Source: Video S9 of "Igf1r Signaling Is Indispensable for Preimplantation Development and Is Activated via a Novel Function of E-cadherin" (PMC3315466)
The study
The authors replace E-cadherin in mouse embryos with N-cadherin or with E-/N-cadherin chimeras, or remove it, and film development in culture with or without added factors, to test what E-cadherin and Igf1r signalling do in forming the trophectoderm (outer cell layer) of the blastocyst.

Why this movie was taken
It is one of several recordings of different genotypes given the ligand Igf1 (100 ng/ml). Left, labelled "E-cad ko": an embryo with no zygotic E-cadherin gene function (maternally supplied protein may remain). Right, "+/+": a wild-type control littermate. Neighbouring embryos at the edges are unlabelled. Greyscale transmitted light, no fluorescent marker. Embryos were taken at E2.5 and cultured in KSOM droplets at 37°C. The caption states pictures every 15 min for 24 h; no clock or scale bar is visible in the frames supplied, and the file has only about 67 distinct frames, so exact frame times are unsure.

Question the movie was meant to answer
With Igf1 added, how does an embryo lacking E-cadherin develop compared with its control littermate, and does it form a blastocyst?

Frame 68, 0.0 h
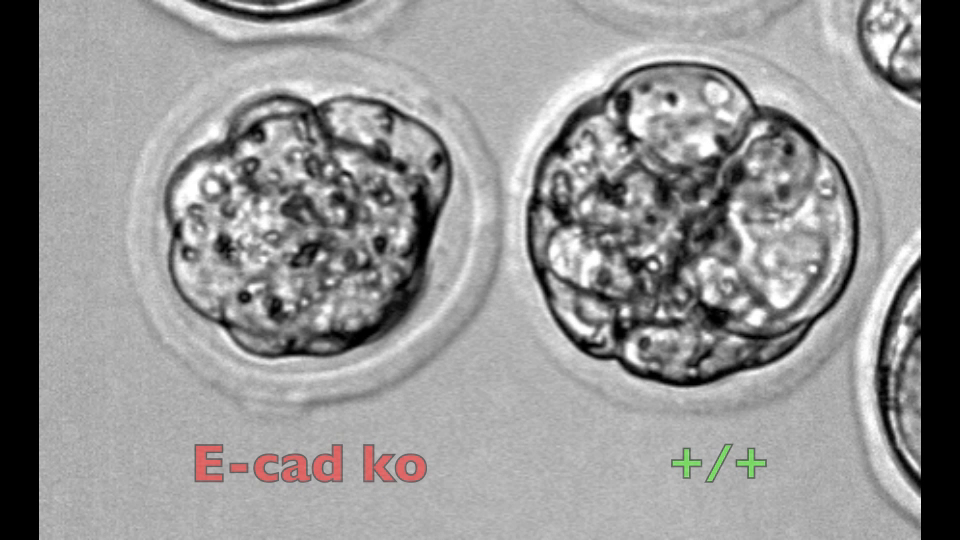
Both embryos are late morulae, the stage at which outer cells should become an epithelium, the trophectoderm. Normally E-cadherin, linked through catenins to cortical actin, draws the blastomeres together at compaction and helps the outer cells polarise. These cells then seal their borders with tight junctions and pump sodium through basolateral Na/K-ATPase; water follows, opening the blastocoel and pushing the inner cells to one side. The experiment asks whether stimulating Igf1r with added Igf1, a survival and growth signal, allows this without zygotic E-cadherin.

The knockout's cells still hold together: they form one lobed mass in which most internal borders are hard to trace, though several outer cells bulge and are separated by clefts. Maternal E-cadherin probably provides some of this adhesion, but the frame cannot show how much remains. Many small vesicles or granules lie across the mass, and no cavity is evident.

The wild-type littermate is larger and nearly fills its zona pellucida, while the knockout leaves a wide perivitelline space. On one side of the control, a smooth, thin-walled bulge encloses a pale area that may be early cavity fluid or simply large, clear blastomeres; only its later growth will tell. The control therefore may already be slightly ahead.

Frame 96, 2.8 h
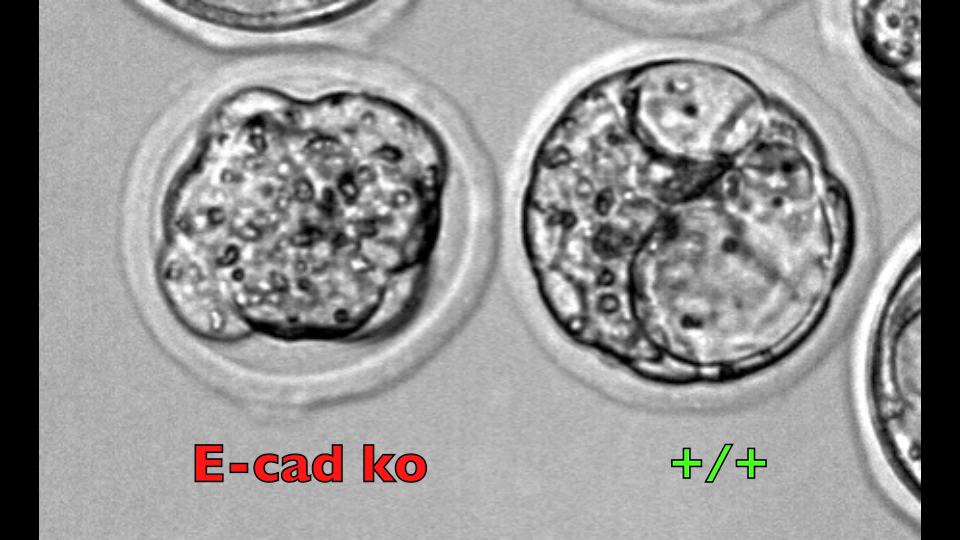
The wild-type embryo is now forming a blastocoel. Its pale compartment enlarges steadily and rounds out against the granular cell mass, while the cells over its outer side stretch into a thin wall. This growth favours fluid over large, clear blastomeres, settling the earlier doubt, and implies that the outer epithelium seals well enough to retain it, probably driven by Na/K-ATPase. The embryo's overall diameter hardly changes, so the early fluid mainly displaces and flattens cells rather than stretching the embryo. A second clear, round compartment stays separate; it may be another cavity or a swollen cell.

The knockout opens no visible cavity. One outer cell rounds up and protrudes by about 1 h, then broadens back against its neighbours, so it retains some adhesion. Mitotic rounding or a shift in cortical tension could explain this, but no division is resolved. Added Igf1 has not yet brought the knockout to visible cavitation, though it may simply be later.

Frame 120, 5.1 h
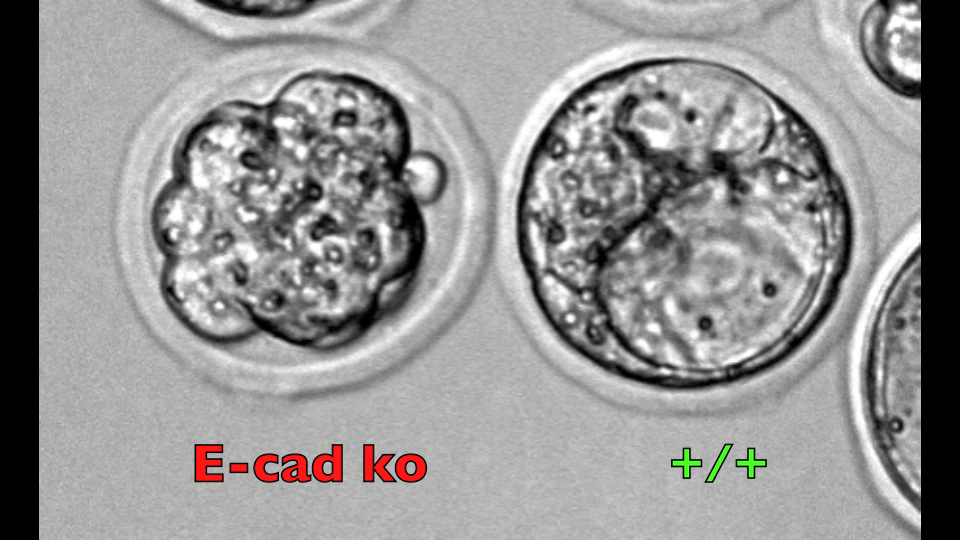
The knockout is losing compaction. From about 4.3 h, several outer cells round up and the clefts between them deepen, turning the lobed mass into a cluster of distinct domes. Cell contacts spread when adhesion and cortical tension outweigh each cell's tendency to round, so that balance is probably tipping. In earlier work, zygotic E-cadherin nulls compact on maternal protein and then decompact as it runs out, which fits here, though protein is not visible. Mitotic rounding seems less likely with so many cells changing and staying domed. A small, clear, granule-free sphere also emerges at the edge by 4.3 h and grows; it could be a membrane bleb or a cell fragment, so it does not by itself show death. No cavity is visible despite Igf1.

The wild-type blastocoel keeps growing and pushes into the granular cell mass. Its outer bulges flatten into a smooth contour, as expected of a sealed trophectoderm under pressure. The second compartment flattens but remains distinct.

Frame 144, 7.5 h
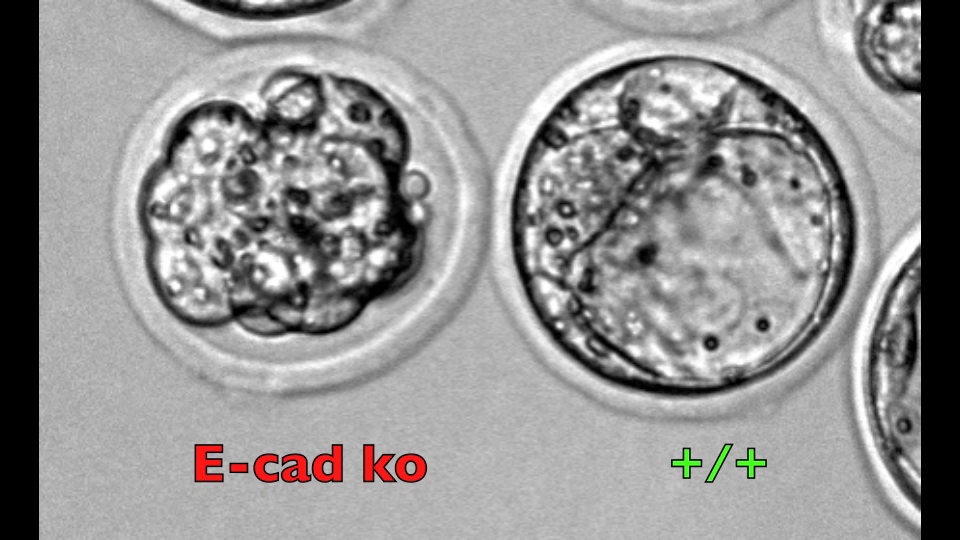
The knockout keeps coming apart as a tissue, now with local signs of cell stress. Between 6.0 and 6.5 h a small round body emerges in the cleft between two large domes, and it stays rounded and largely separate. Its small size suggests an extruded cell or fragment, but division is not excluded: a line crosses it, without clear daughters. The clear sphere is still growing at 6.5 h and keeps its full width at 7.0 h, but by 7.5 h only a sphere about half as wide is left, with a second tiny one beside it. Growing over some two and a half hours and then failing within one half-hour step fits a swelling, granule-free fragment that bursts or empties better than an ordinary bleb. The surface beside it is ragged, perhaps from further blebbing or early death. From 7.0 h two low, clear arcs also lift from the lower margin, as outer cells begin to swell or detach. Bright vacuoles appear inside, but no shared cavity forms despite Igf1.

In the wild type, the blastocoel takes over space from its neighbours. The granular cells beside the second compartment thin to a fine border, and that compartment narrows, as if squeezed. The embryo widens by about 3%, so fluid pressure is probably beginning to stretch the trophectoderm itself.

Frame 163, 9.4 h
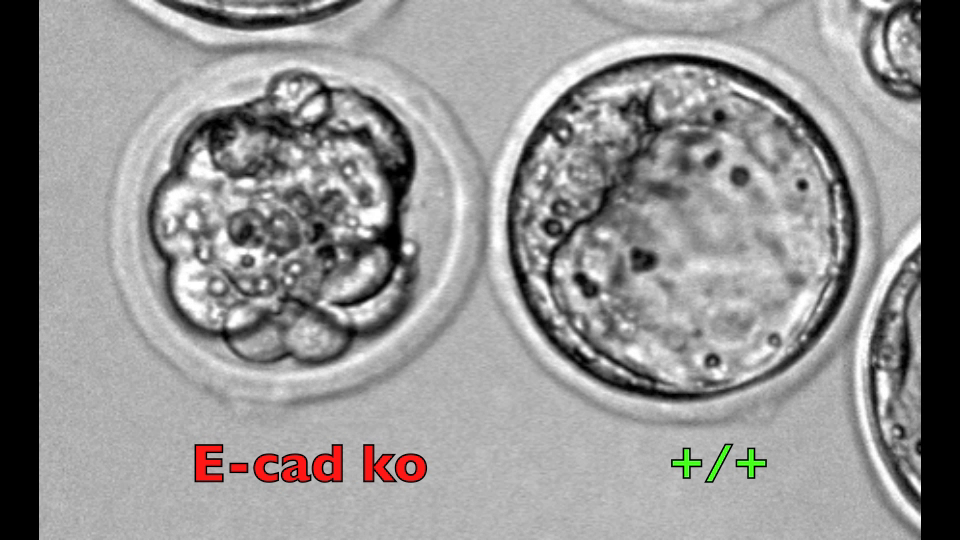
The wild-type embryo is consolidating its fluid into one dominant blastocoel. Between 8.4 and 8.9 h the sharp border of the second compartment and the partition beside it fade, and the cavity reaches almost to the thin outer wall, leaving only a low, granular bump there. Either a smaller lumen has merged with the main one or a swollen cell has flattened into the trophectoderm; a focus shift could also hide a remaining septum. Granular cells now gather on one side, where the inner cell mass should lie. The embryo widens by only about 2%, so most of the change is internal.

The knockout still does not behave as one sealed epithelium. The smooth, granule-poor arcs along its lower edge swell into two domes, one standing clear by 8.0 h and the second by 8.4 h, and both persist. Lasting well over an hour, they suit swollen outer cells or large, stable protrusions better than ordinary blebs, which usually retract within minutes. Beside the small round body a clear dome stands out at 8.0 h, shrinks and darkens by 8.4 h, and is replaced by a dark, granular patch from 8.9 h. That sequence would fit a shrinking, degenerating cell, but death is unproven. With Igf1 present, no shared cavity has opened.

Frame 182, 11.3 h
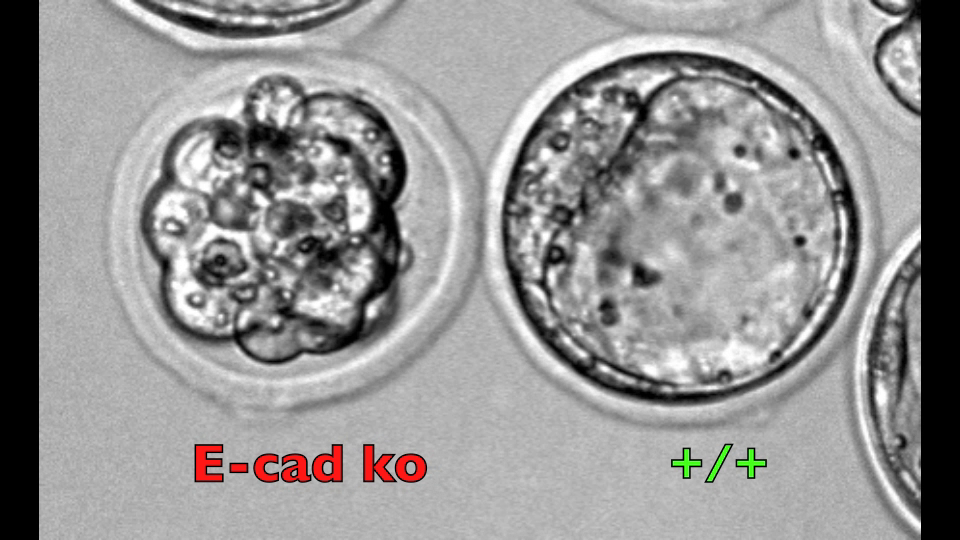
The knockout keeps losing cohesion. The flattened cells near the small round body separate into rounded domes by 11.3 h, and clefts on the adjoining side deepen, so weakening adhesion still seems to be letting cortical tension round each cell. The dark, granular material noted earlier leaves the outer dome but collects beneath the small round body, where it remains. It may be debris or a shrunken cell displaced inward, or cells overlapping in depth, so its meaning stays open. A dark-cored body in a clear halo persists from about 9.9 h; it could be an apoptotic or engulfed fragment, or a vacuole. The line crossing the small round body now looks like overlap with its neighbour, which weakens the case for division. Pale vacuoles stay isolated, and no shared cavity appears despite Igf1.

The wild-type blastocoel presses the inner cells into a compact crescent, whose ragged inner border becomes a smoother arc. At the opposite wall, a trophectoderm cell or small fluid pocket bulges inward from 9.9 to 10.8 h, then flattens by 11.3 h. The embryo keeps widening through this, so the cavity did not collapse and the epithelium probably stays sealed.

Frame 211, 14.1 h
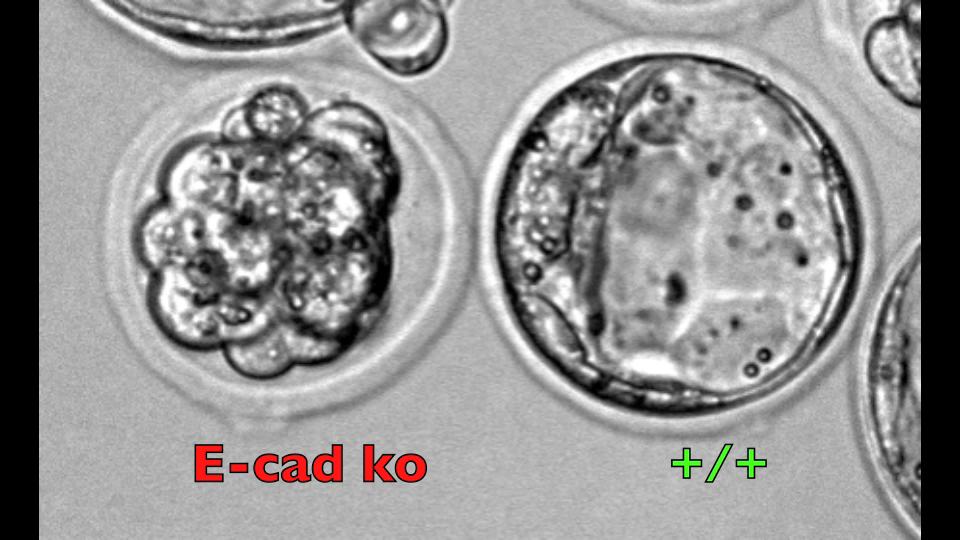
The wild-type blastocyst is moving from opening its cavity to expanding it. It widens by about 3% and presses closer to its zona, while the inner cells flatten into a thinner cap. The cap's inner border is straight at 12.2 h but broken by a dark band at 13.6–14.1 h, probably an overlapping trophectoderm cell or a change in tilt or focus. From about 13.1 h, fine branching borders outline broad, polygonal cells across the cavity's face. These are probably mural trophectoderm cells, stretched into a thin sheet as pumped fluid raises the pressure. A pale cell or pocket bulges inward from the far wall at 12.2–13.6 h and then flattens, again without collapse of the cavity, so the seal appears to hold.

The knockout remains a cluster of rounded domes and gains no lumen. Its dark-cored, haloed body becomes denser by about 12.7–13.6 h, then less distinct; this strengthens the case for a dying or engulfed fragment without proving it. Bright spaces appear and shift between cells or within them, including one beside the dark-cored body at 13.6 h, but none merges into a lasting cavity. By 14.1 h a clear sphere sits beside the small round body; it may be a bleb, a fragment or a swelling cell. Igf1 has still not restored visible epithelial function.

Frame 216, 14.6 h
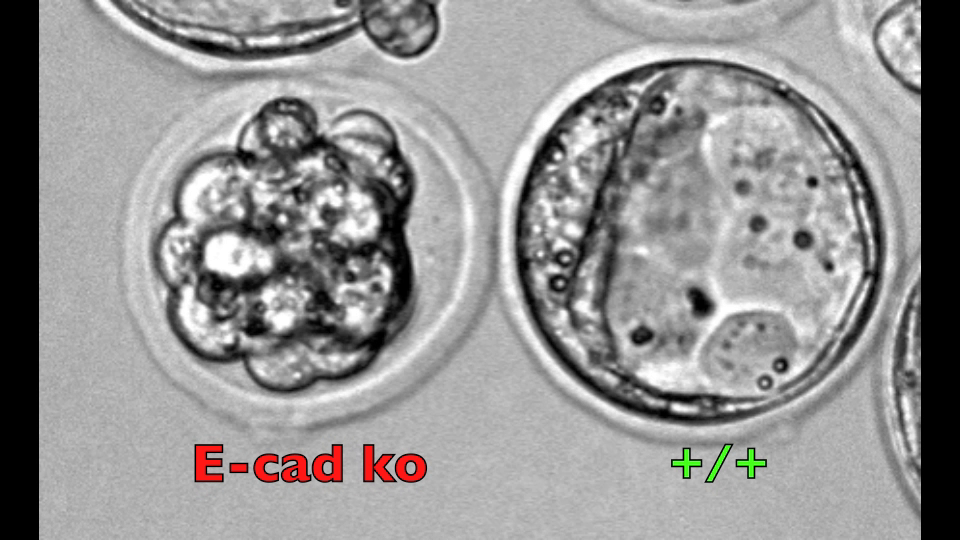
The wild-type embryo keeps its expanded, sealed blastocyst form and may be remodelling individual trophectoderm cells. Across the cavity's face, one granular cell that had straight, polygonal borders now has a smaller, rounded outline, and a neighbouring border also curves. This could be mitotic rounding within the sheet, or cortical contraction that partly loosens the cell; no chromosomes or daughter cells are visible, and a focus change may contribute. The cavity stays full, with the embryo perhaps fractionally wider, so the epithelium still holds its fluid. The inner cells remain a thin cap with a smoother border.

The knockout still has no blastocoel, but one bright space near its side, next to the dark-cored body, has become larger and sharply oval. It is probably a vacuole or a trapped fluid pocket. In other mouse embryos, cells can pump fluid into their own vacuoles, and vacuoles have been reported where cell adhesion is defective (PMC8096435), so it need not mean that contacts have sealed. Whether it lasts will help decide. Domes near the small round body bulge slightly more, in keeping with weak adhesion. The clear sphere beside that body is still there, partly hidden behind it.

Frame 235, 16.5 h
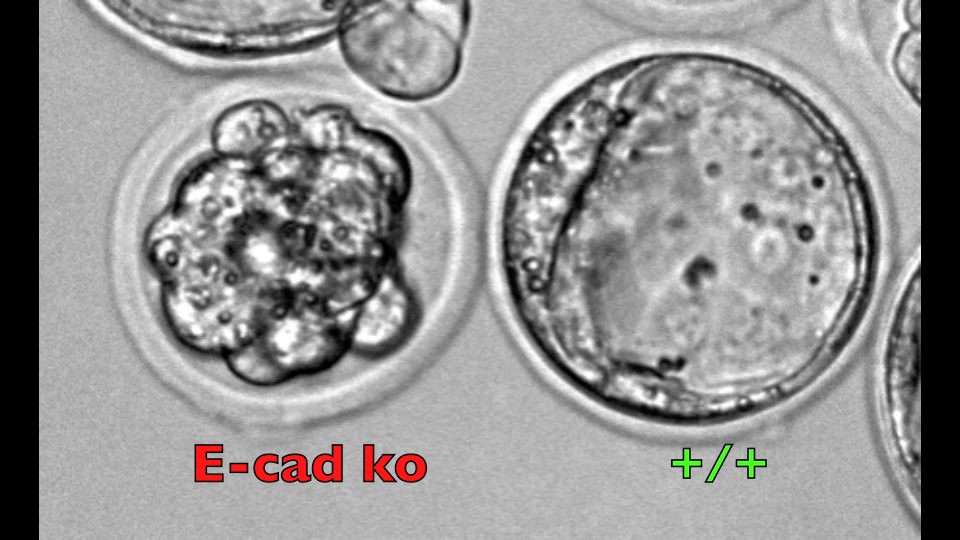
The knockout fails to keep the fluid pocket it had at 14.6 h. The bright oval space lasts to about 15.6 h, then breaks up and shrinks to a small central spot by 16.5 h, so any local seal was probably temporary, although a vacuole emptying or leaving focus would look similar. At the top, the clear sphere beside the small round body swells from 15.1 h and becomes a smooth dome by 16.5 h. The small round body, distinct for most of the recording, becomes irregular by 15.6 h and is lost by 16.5 h, leaving ragged material nearby; it has probably broken up or slipped beneath its neighbours. A pale dome also emerges low on the side facing the control from 15.6 h and is a distinct lobe by 16.0 h. These changes suit swelling of outer cells or fragments as contacts weaken. A haloed, dark-cored body, probably the one followed earlier, reaches the edge, as a fragment being expelled might. Igf1 has still produced no shared cavity.

In the wild type, the rounded trophectoderm cell loses its outline by 15.1 h, leaving a low inward curve that flattens by 15.6 h. Respreading is likely; no daughters support mitosis. The cavity stays full and the embryo widens by about 2%, so the seal persists and fluid is still being gained.

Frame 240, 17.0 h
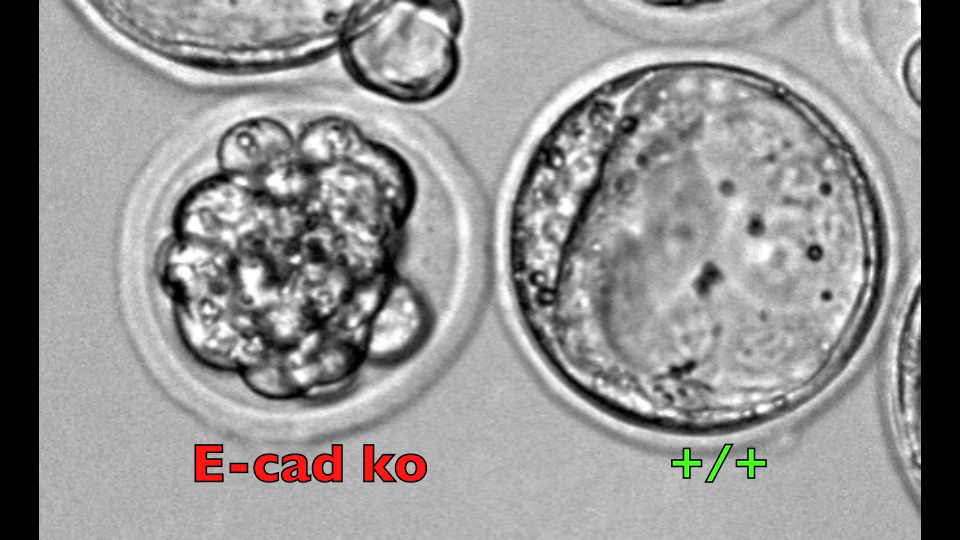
The knockout's cells keep rearranging as loosely joined, rounded units rather than as a sheet. On the side away from the control, the notch between two large outer domes sharpens and a border now runs inward from it, as expected if their contact is weakening. The two small domes at the top stand out as smooth, separate spheres. The ragged membrane seen between them at 16.5 h has gone; it was brief blebbing or the last remains of the small round body that stood there. The central bright spot becomes smaller and irregular, so it shows no sign of growing into a lumen. The haloed body at the edge is no longer distinct, and a thin, pale bulge lies there instead; expulsion, breakdown or a focus change could each explain this, so its fate stays open. Igf1 has still not produced a cavity.

The wild-type blastocyst keeps its full cavity and is at most about 1% wider, so its epithelium remains sealed. The dark fold near the lower end of the inner-cell cap becomes less distinct, perhaps as trophectoderm cells flatten there, though focus may contribute.

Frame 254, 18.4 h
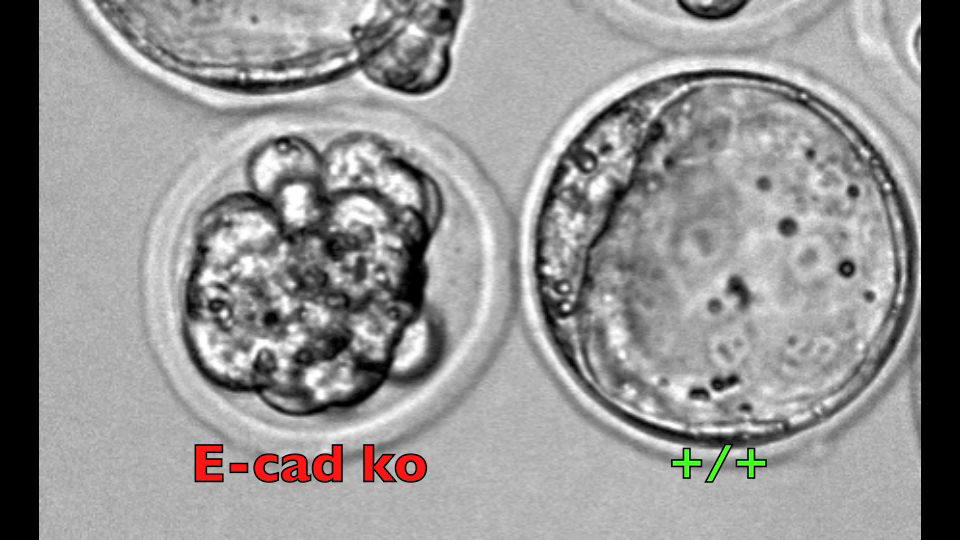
The knockout's cells can still spread against each other for a time, although they form no sealed layer. By 17.5 h the notch between the two large domes facing away from the control has smoothed into one contour. One of the two small top domes broadens into its granular neighbour, while the other stays spherical. This fits residual, patchy adhesion, though rotation or refocusing could contribute, so the 17.0 h notch was not a lasting loss of contact. A haloed, dark-cored body is again distinct just inside the edge; if it is the same one, it was not expelled. The central bright spot is lost by 17.5 h, but a separate bright space at the base of the spherical top dome becomes sharper by 18.0–18.4 h. It is probably a vacuole or a small pocket between that dome and the cell beneath it. No shared cavity opens despite Igf1.

The wild-type blastocyst keeps its size to within about 1% and its cavity stays full, so its seal holds; the inner-cell cap gains only a slight bend.

An unlabelled neighbour's bulge, possibly trophectoderm herniating through the zona, swells until 18.0 h, then crumples by 18.4 h. The visible wall inside the zona stays pressed outward, so the bulge itself probably contracted, or lost fluid outward or back through its neck.

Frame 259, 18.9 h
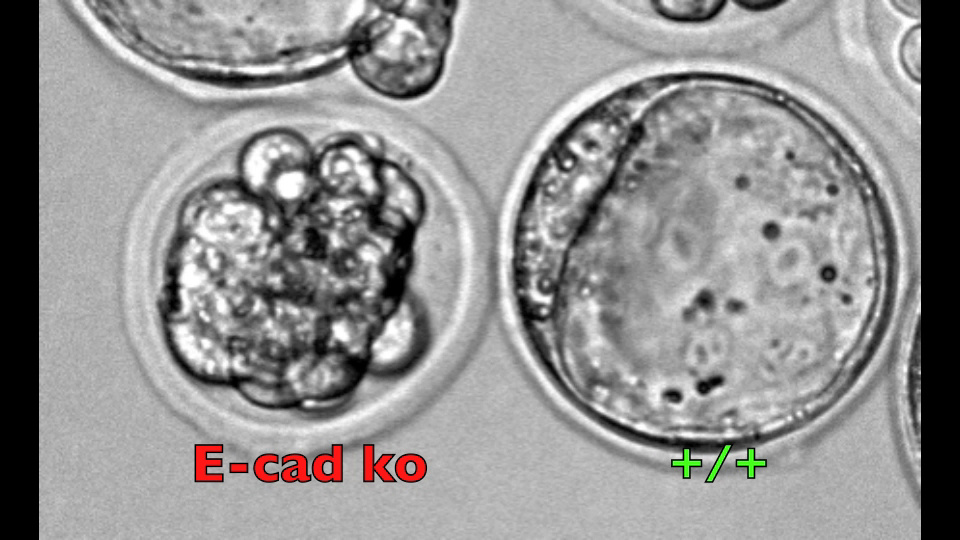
The knockout's brief spreading does not last. The broad lobe at its top, on the side facing the control, now appears as a small, sharply bounded dome with a second dome beside it, and a granular cell at the lower margin is also outlined more clearly. Contacts that widen and then narrow again within about an hour suggest adhesion too weak to hold against cortical tension, although the embryo may have turned or shifted focus, since its internal pattern changes too. The bright space at the base of the spherical top dome is now round and appears to lie within or over that dome, which favours a vacuole. The pale lobe facing the control persists, so it is probably a swollen cell or stable protrusion rather than a short-lived bleb. The haloed body is no longer distinct, and no cavity opens despite Igf1.

The wild-type blastocyst keeps its diameter, full cavity and thin inner-cell cap, so its epithelium remains sealed.

The unlabelled neighbour's crumpled bulge is rounder again but still far smaller than before it crumpled. The start of refilling favours reversible contraction or a resealed leak over lasting rupture.

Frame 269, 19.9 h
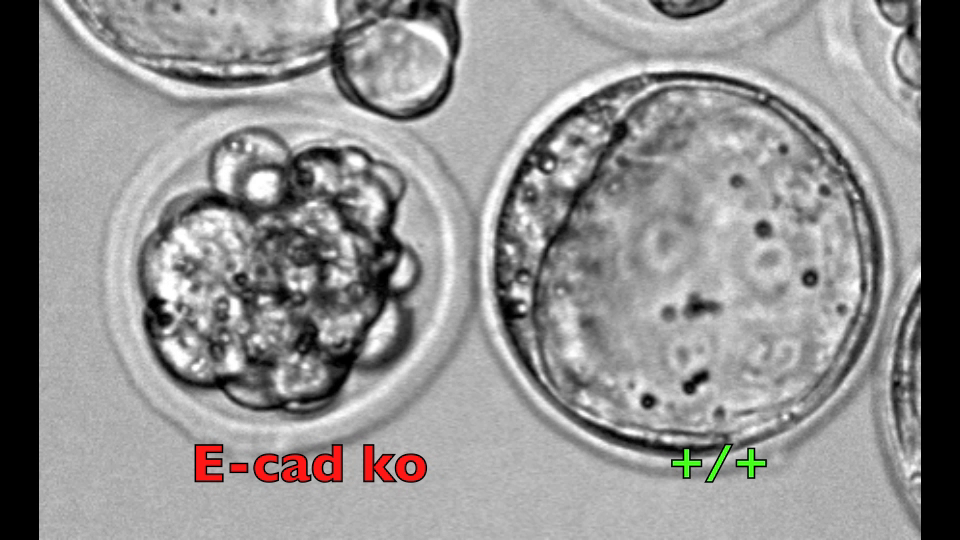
The knockout's surface keeps breaking into separate swellings rather than closing into an epithelium. Just above the persistent pale lobe, on the side facing the control, a small, clear, granule-free bulge appears by 19.4 h and rounds out by 19.9 h. It is probably a bleb or swollen fragment, pushed out where cortex or adhesion is weak. The domes beside it at the top rearrange into a cluster of smaller lobes, while the large dome away from the control broadens into a smoother contour, so cells can still spread locally. The bright, round space within or over the spherical top dome blurs at 19.4 h and is sharp again at 19.9 h; it is probably the same vacuole and not a blastocoel. Igf1 has still produced no shared cavity.

The wild-type blastocyst holds its full cavity and thin inner-cell cap, so its seal persists.

The unlabelled neighbour's bulge enlarges steadily and becomes clear and thin-walled. Refilling like this supports a herniated trophectoderm pocket, and suggests that any leak has resealed and that fluid again enters faster than it escapes.

